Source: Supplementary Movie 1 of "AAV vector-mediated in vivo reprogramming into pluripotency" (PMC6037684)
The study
The authors package the four factors Oct-3/4, Klf4, Sox2 and c-Myc (OKSM), one per vector, into self-complementary AAV vectors, and test them for reprogramming of mouse cells in culture and in adult mice.

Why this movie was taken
It belongs to the characterisation of colonies obtained in culture. Mouse embryonic fibroblasts (C57BL/6) were transduced with AAV-DJ vectors expressing codon-optimised human OKSM from the SFFV promoter, at an MOI of 1×10^4 and an O:K:S:M ratio of 4:1:1:1. The resulting colonies were kept without LIF, the factor used to hold mouse stem cells undifferentiated. A single field was filmed with an AmScope MD800E camera on an Olympus CKX41 microscope. It appears to be plain transmitted light; no marker or stain is described, so the blue and brown tones should not be read as labels. The first frame is almost black; the reason is not given. Frame interval, duration and scale are not given, and no clock or scale bar is visible in the two frames seen.

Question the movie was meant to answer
How do the cells in this culture look and behave without LIF, and does anything in the field change over the clip, where and with what timing?

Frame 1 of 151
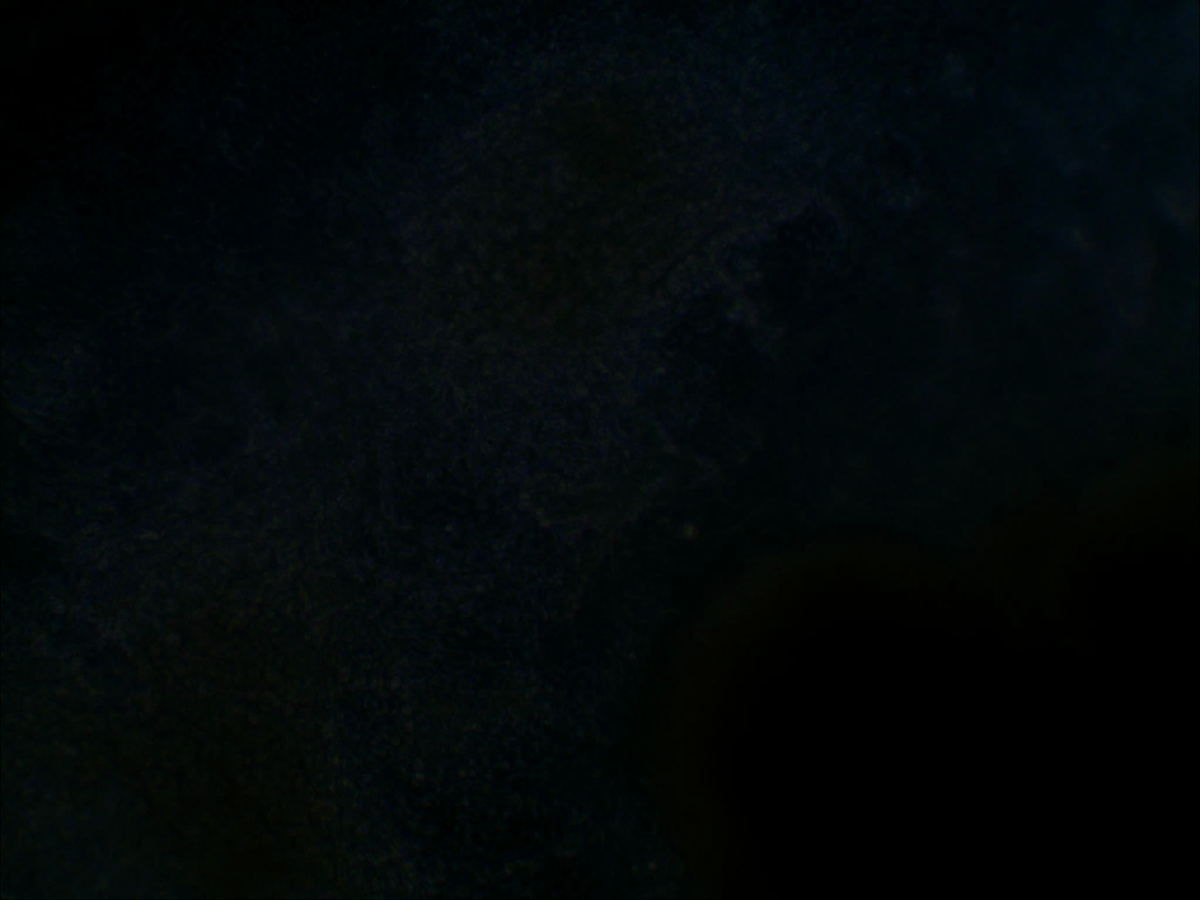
These cells descend from mouse fibroblasts pushed toward pluripotency by OKSM delivered on AAV. The vector genomes stay mostly episomal and are diluted as cells divide, so a stable pluripotent state depends on the cells' own Oct4–Sox2–Nanog network taking over. In mouse stem cells LIF supports that state through gp130 and STAT3; without it, FGF/ERK signalling generally favours exit, and crowded colonies can form mixed tissues from all three germ layers, much as embryoid bodies do. The clip therefore tests what these colonies do without LIF: stay quiet, spread and rearrange, or show a specialised behaviour such as spontaneous contraction, which would point to muscle-type differentiation.

The culture is already crowded and three-dimensional. Small cells pack into dense mounds joined by a continuous sheet, with thinner areas and torn-looking edges between them, rather than forming separate, smooth-edged, compact colonies. Beside the sheet, a large rounded mass with a second lobe blocks the light and has a blurred rim, so it is probably many cell layers thick and rises out of focus, although the very dim exposure exaggerates its opacity. This architecture fits overgrown, differentiating colonies, but shape alone cannot identify lineages, and one frame says nothing yet about movement.

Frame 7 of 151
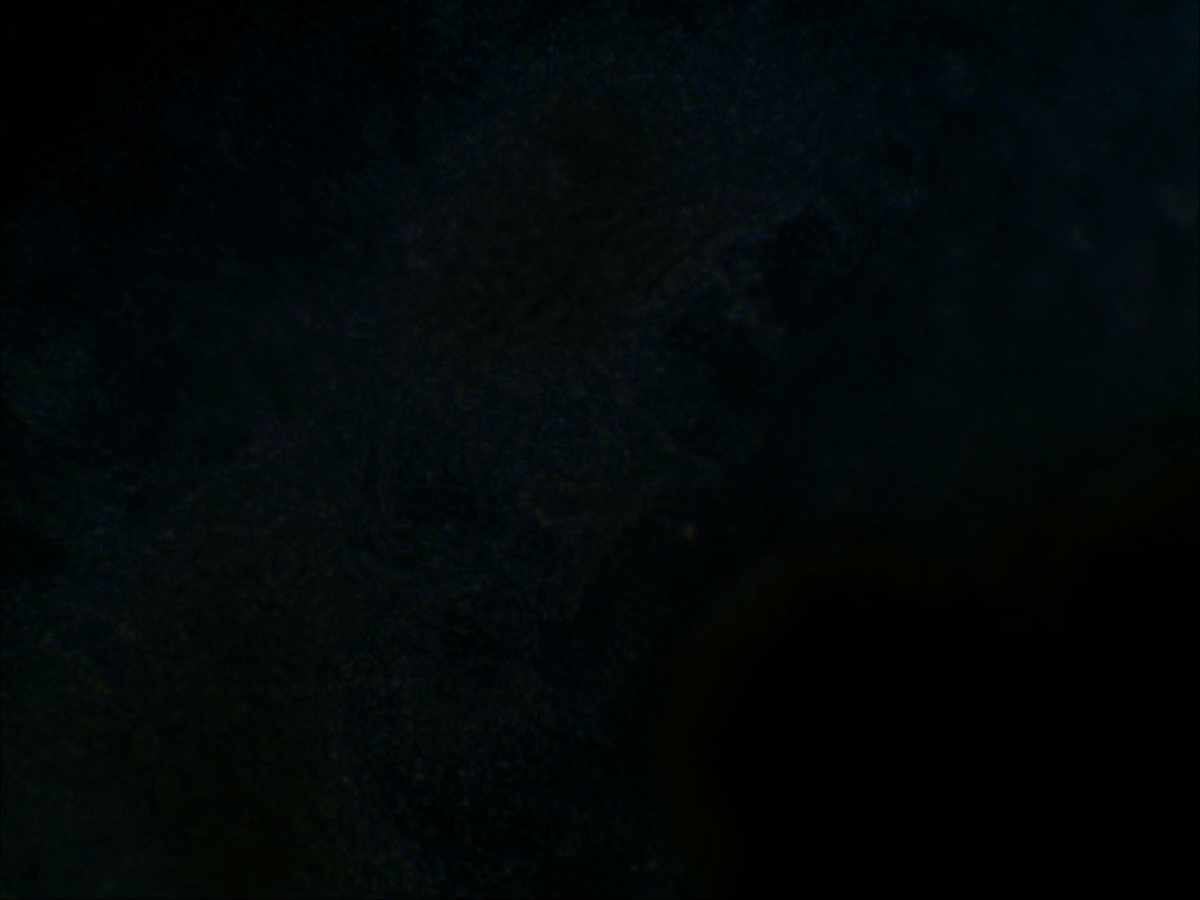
The cell sheet may be starting to contract locally. It is still through frame 5; at 6 the cells of the mound beside the ragged edge begin to shift, and at 7 both mounds and the bridge between them are displaced, with curved, fold-like lines bowing beside the bridge. The two mounds move in opposite directions, each toward the bridge, and cells in the upper part of the farther mound travel about one cell width. The ragged free edge, the small bright body beside it and the thick rounded mass barely move, which argues against the whole dish or stage shifting.

Tissue drawing inward from both sides around a fixed surround is what the first phase of a contraction should look like. In differentiating mouse stem-cell cultures, cardiomyocytes coupled by gap junctions shorten together when calcium activates actomyosin, dragging passive neighbours with them. That identity remains a guess, and one displacement could also be a slow mechanical release. Relaxation to the starting shape, then repetition at the same site, would favour beating.

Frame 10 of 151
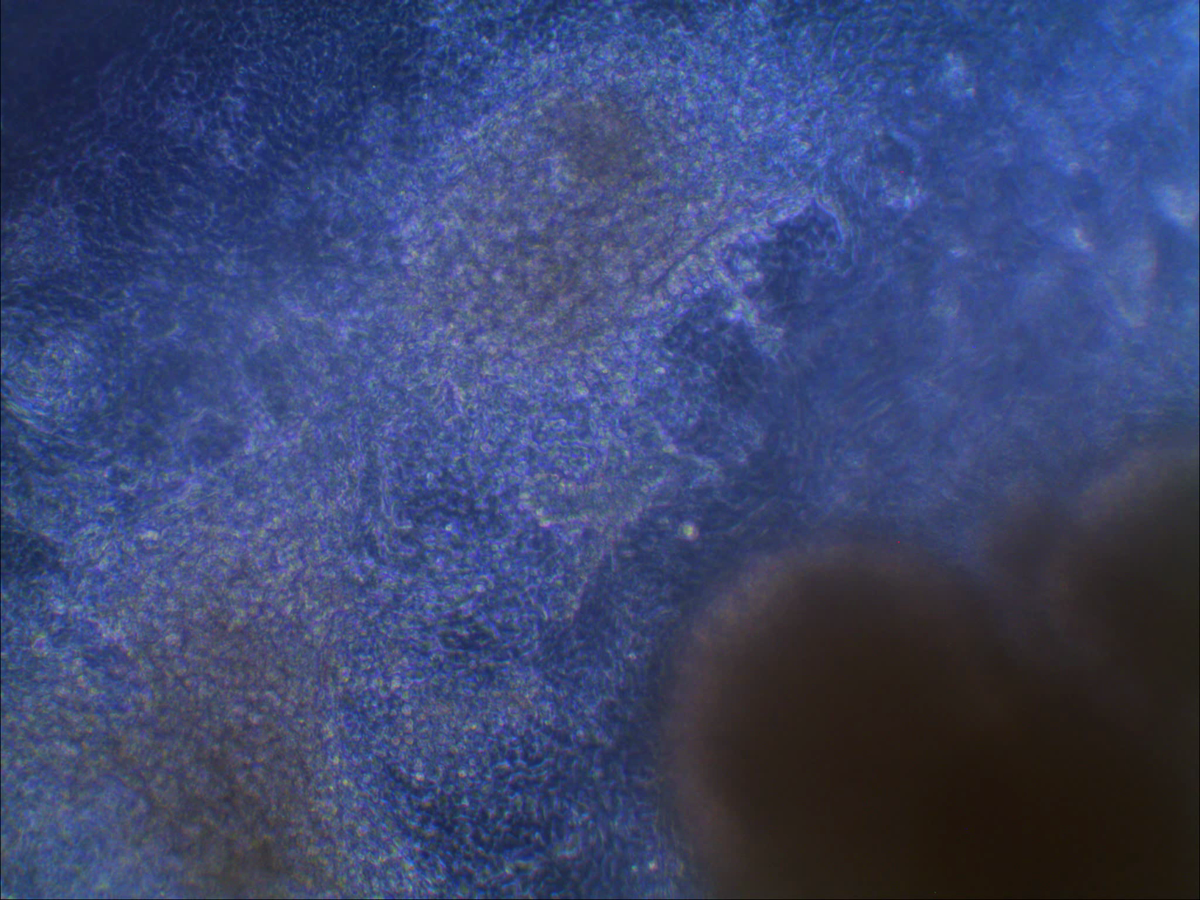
The sheet finishes the movement it began and returns to its starting shape. At frame 8 the mound beside the ragged edge is almost back while cells of the farther mound are still displaced toward the bridge; by 9 and 10 both mounds and the bridge match their resting arrangement, cell for cell. A displacement that reverses fully within about three frames fits a contraction with elastic recoil better than a slow tear or spreading, though it still has to repeat. The strong brightening is an exposure change, not a cell response.

The tissue architecture is now readable. The two mounds are packed with small, rounded to polygonal cells, while the thinner sheet near the thick mass and at the far margin holds elongated, partly aligned cells. That mix fits colonies differentiating without LIF alongside spindle-shaped stromal cells, which could be mesenchymal derivatives or unreprogrammed fibroblasts. The thick mass resolves into two large lobes with a smaller bulge in the cleft between them. It is probably a solid, many-layered aggregate resembling an embryoid body, or several fused ones, though its lineages remain unknown.

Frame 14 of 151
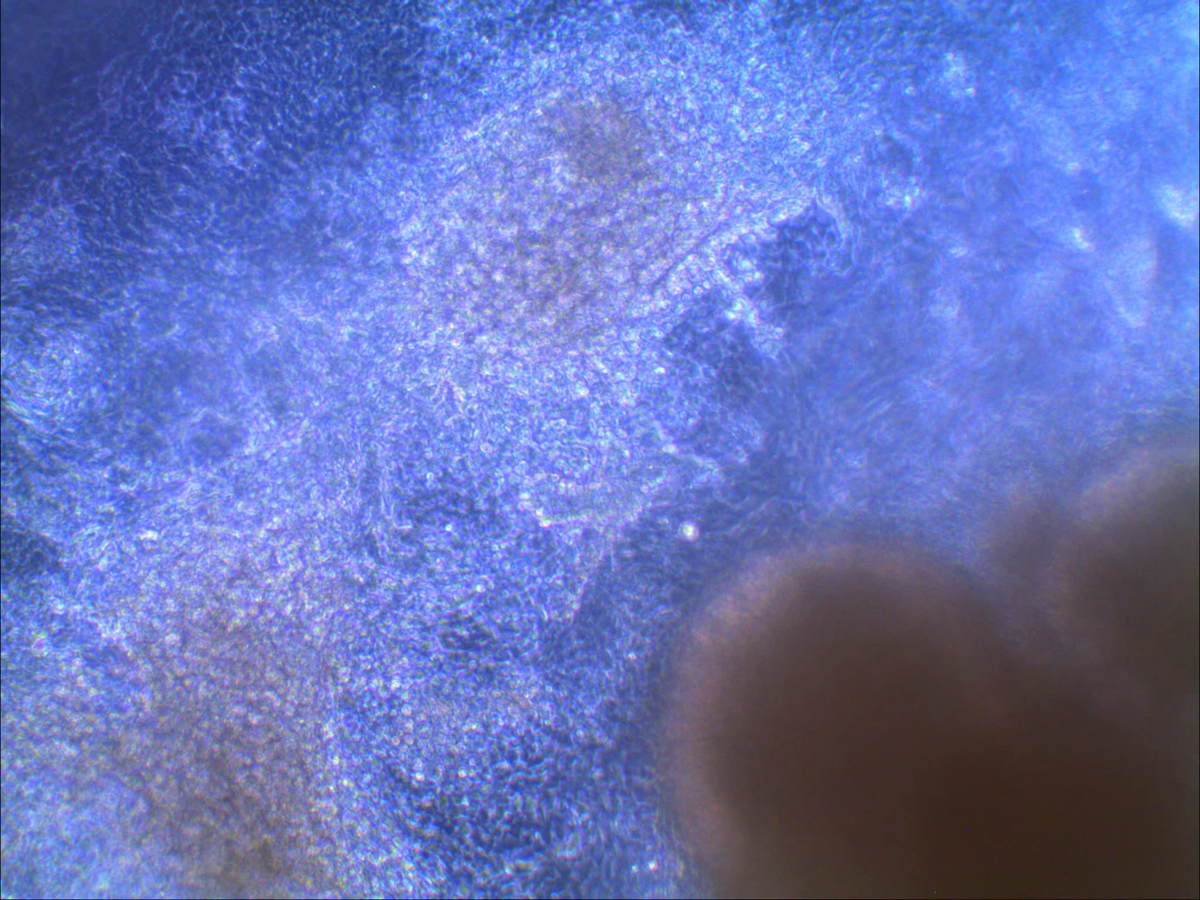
The culture stays mechanically quiet over this interval: the mounds, the ragged free edge, the small bright body beside it and the outlines of the thick aggregate hold their places while the whole image brightens together, which is again exposure. If contractile cells are present, they are either between beats or shortening too weakly to move this tissue. With the frame interval unknown, so short a still stretch cannot rule out beating.

The better light strengthens the reading of the aggregate as solid, multilayered tissue. Its lobes pass a dim, fairly even light and show no obvious clear cavity of the kind seen in cystic embryoid bodies, though their thickness could hide one. Elongated cells in the neighbouring sheet run in aligned streaks close to its base, so the two may be attached, probably through stromal cells and matrix, but no pulling between them is visible.

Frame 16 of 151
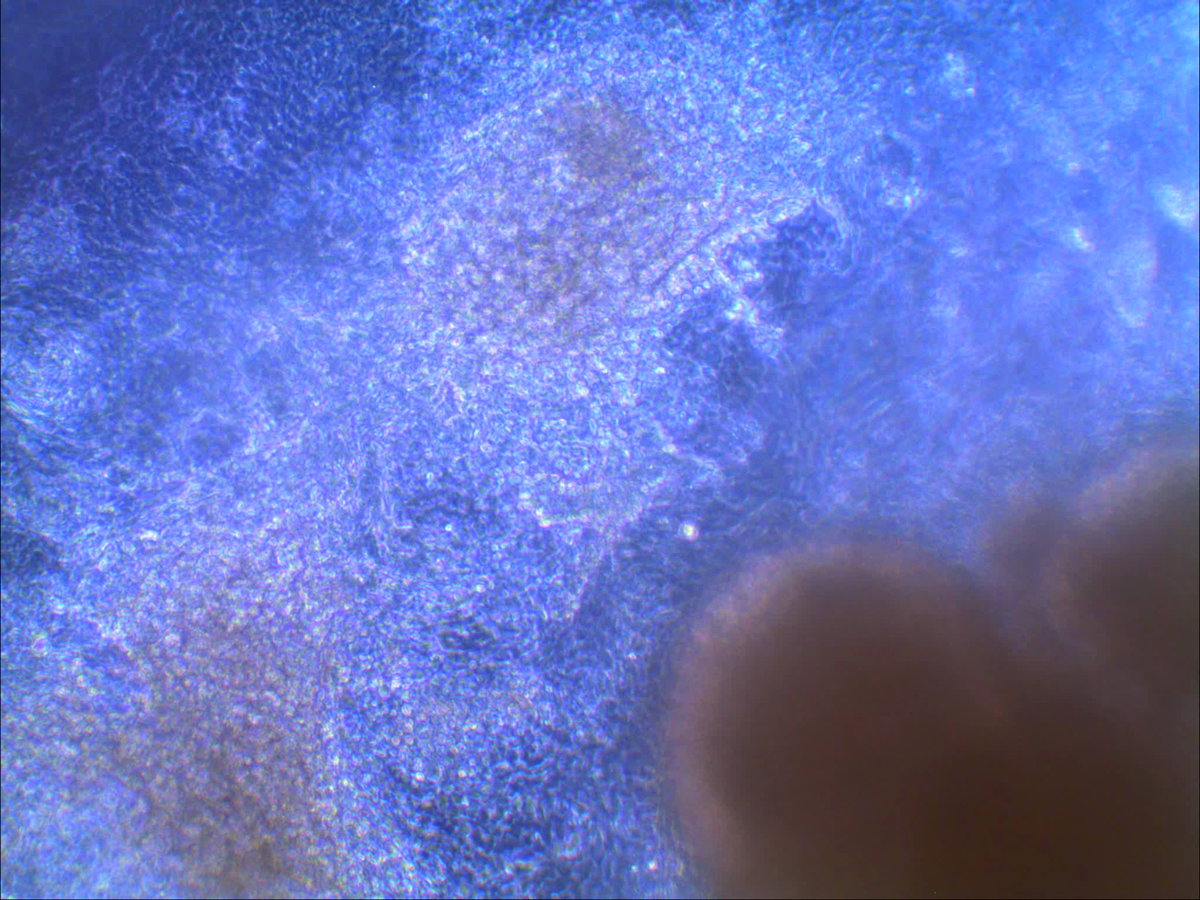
The culture is mechanically at rest. The mounds, bridge, ragged edge and small bright body hold their places, so any contractile cells are between firings or too weak to move this tissue. The quiet after the recoil at frames 8 to 10 is what a brief contraction followed by a longer pause would give, but only a repeat would make that case.

The thick aggregate does not visibly contract either. At 16 the cleft between its lobes and the far lobe's facing flank look clearer, but the whole field brightens in the same step, and light reaching a blurred, opaque rim shifts its apparent border without any tissue moving. The near lobe's rim shifts its apparent border in that same step, as a lighting change would make it do. Muscle-type cells deep inside so thick a mass could still be shortening without showing at its surface, so this is absence of visible movement and not proof of a non-contractile tissue.

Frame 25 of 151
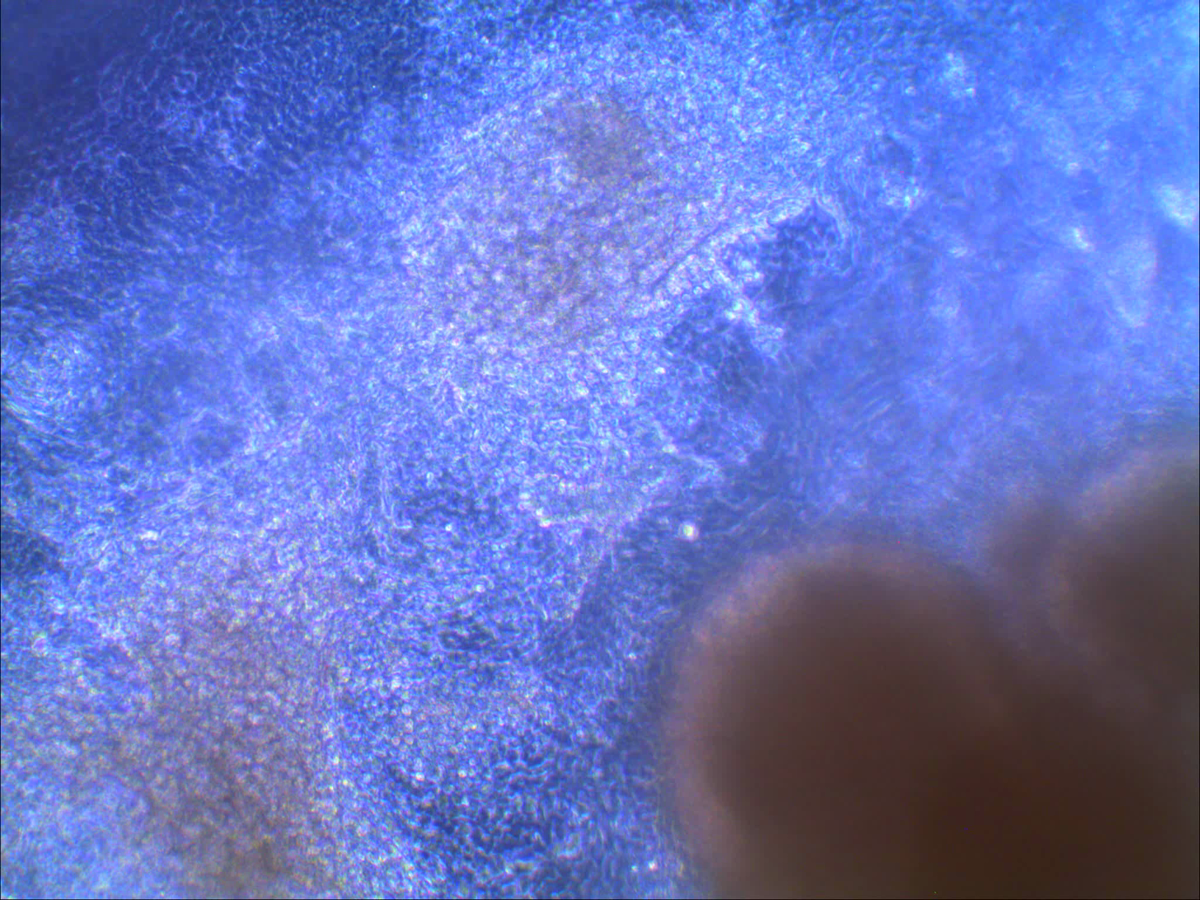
The sheet contracts and relaxes again, which makes spontaneous beating the leading explanation. It is still through frame 18; at 19 the cells of both dense mounds and the bridge smear into oblique streaks and the folds beside the bridge bow, with each mound drawn toward the bridge. At 20 the mound beside the ragged edge is nearly back while the farther mound is still displaced, and by 21 the cells of both are beside their original neighbours and stay there. The thinner tissue toward the aggregate stays crisp. A local, brief, reversible displacement argues against a bumped stage or growth.

The same movement began at frames 6 to 7, and no contraction occurs in between, so the spacing is about 12 frames. Movement of both mounds in one event probably means that coupled muscle cells fire as a unit, although one contractile patch could drag the rest. Cardiomyocytes are the likeliest source, though no marker confirms them. The aggregate shows no clear movement.

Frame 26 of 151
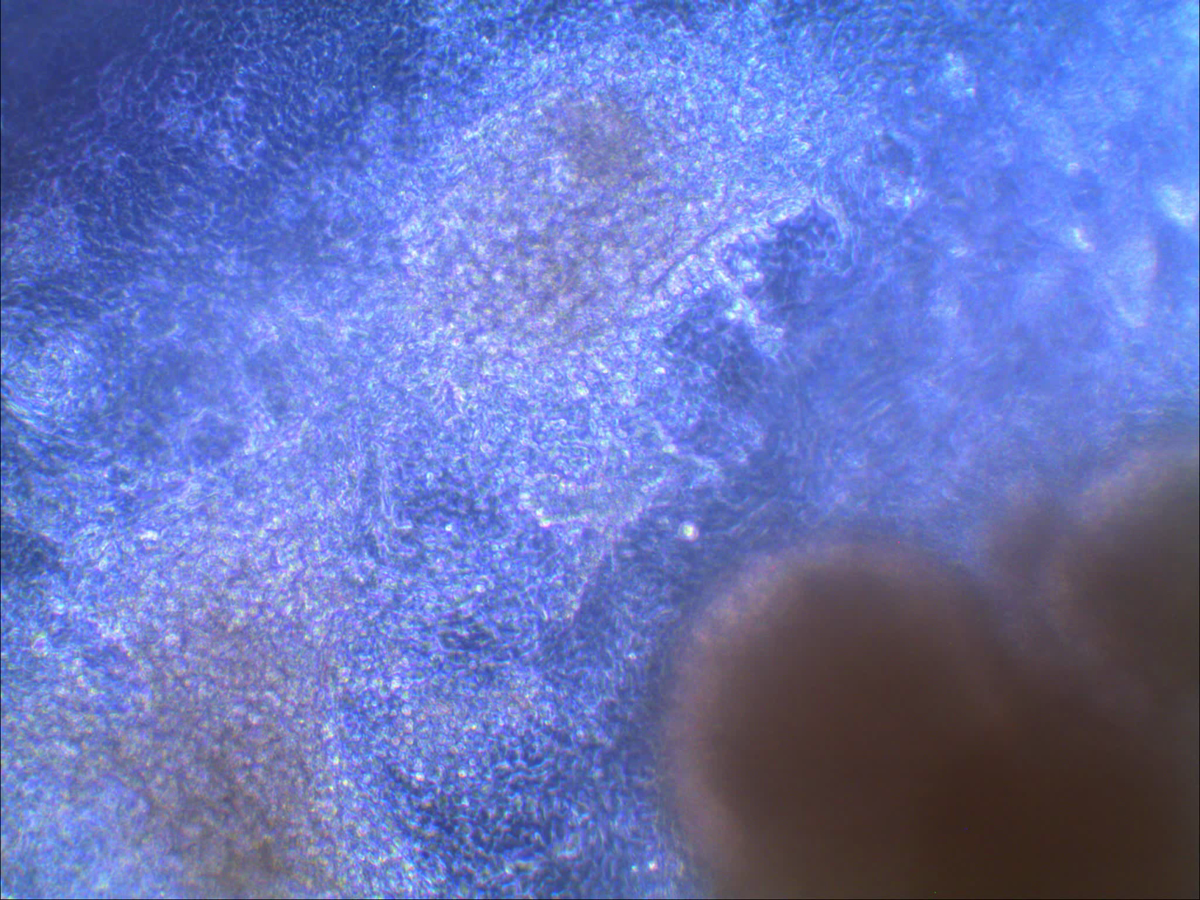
The culture is at rest in this step. Cells of both mounds keep their neighbours and the folds beside the bridge hold their resting curve, as they have since the recoil at frames 20 to 21. If cardiomyocyte-like cells drive the beat, they are probably in the quiet interval in which calcium has been cleared and the membrane is drifting back toward threshold.

The thick aggregate does not contract. The cleft between its lobes and the far lobe's flank look slightly redrawn, but the whole field dims a little in the same step and the aggregate's rims stay where they were, so changed light at a blurred, opaque border explains it better than muscle shortening. No evidence yet supports a second contractile site there.

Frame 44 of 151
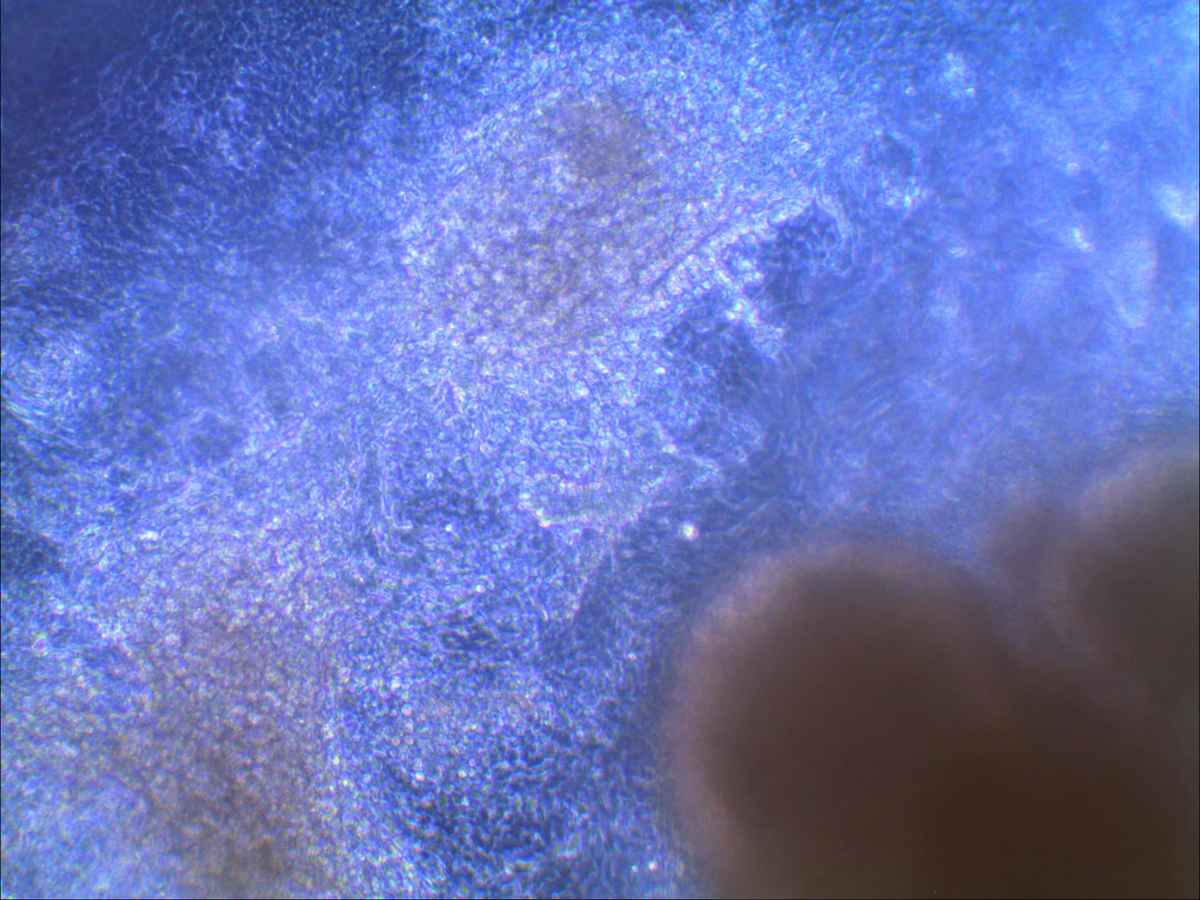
The sheet beats again at the same place after an unusually long pause. Every frame through 39 shows both mounds at rest; at 40 both mounds and the bridge are displaced toward each other and streaked, at 41 the mound beside the ragged edge is nearly recovered while the farther mound and its flank folds are still displaced, and by 42 the cells are sharp and back in place. Smearing within a single exposure means the shortening is quick, and the elastic return suggests that the surrounding cells and matrix store the strain and pull the tissue back.

Cardiomyocyte-like cells firing together through gap junctions would explain this, though no marker excludes other muscle. This beat comes about 21 frames after the last, nearly twice the first spacing, and no contraction occurs in between. The sheet therefore probably skipped a beat, because its pacemaker cells failed to fire or their excitation failed to spread, unless a brief stall in recording hid one. The aggregate shows no clear movement.

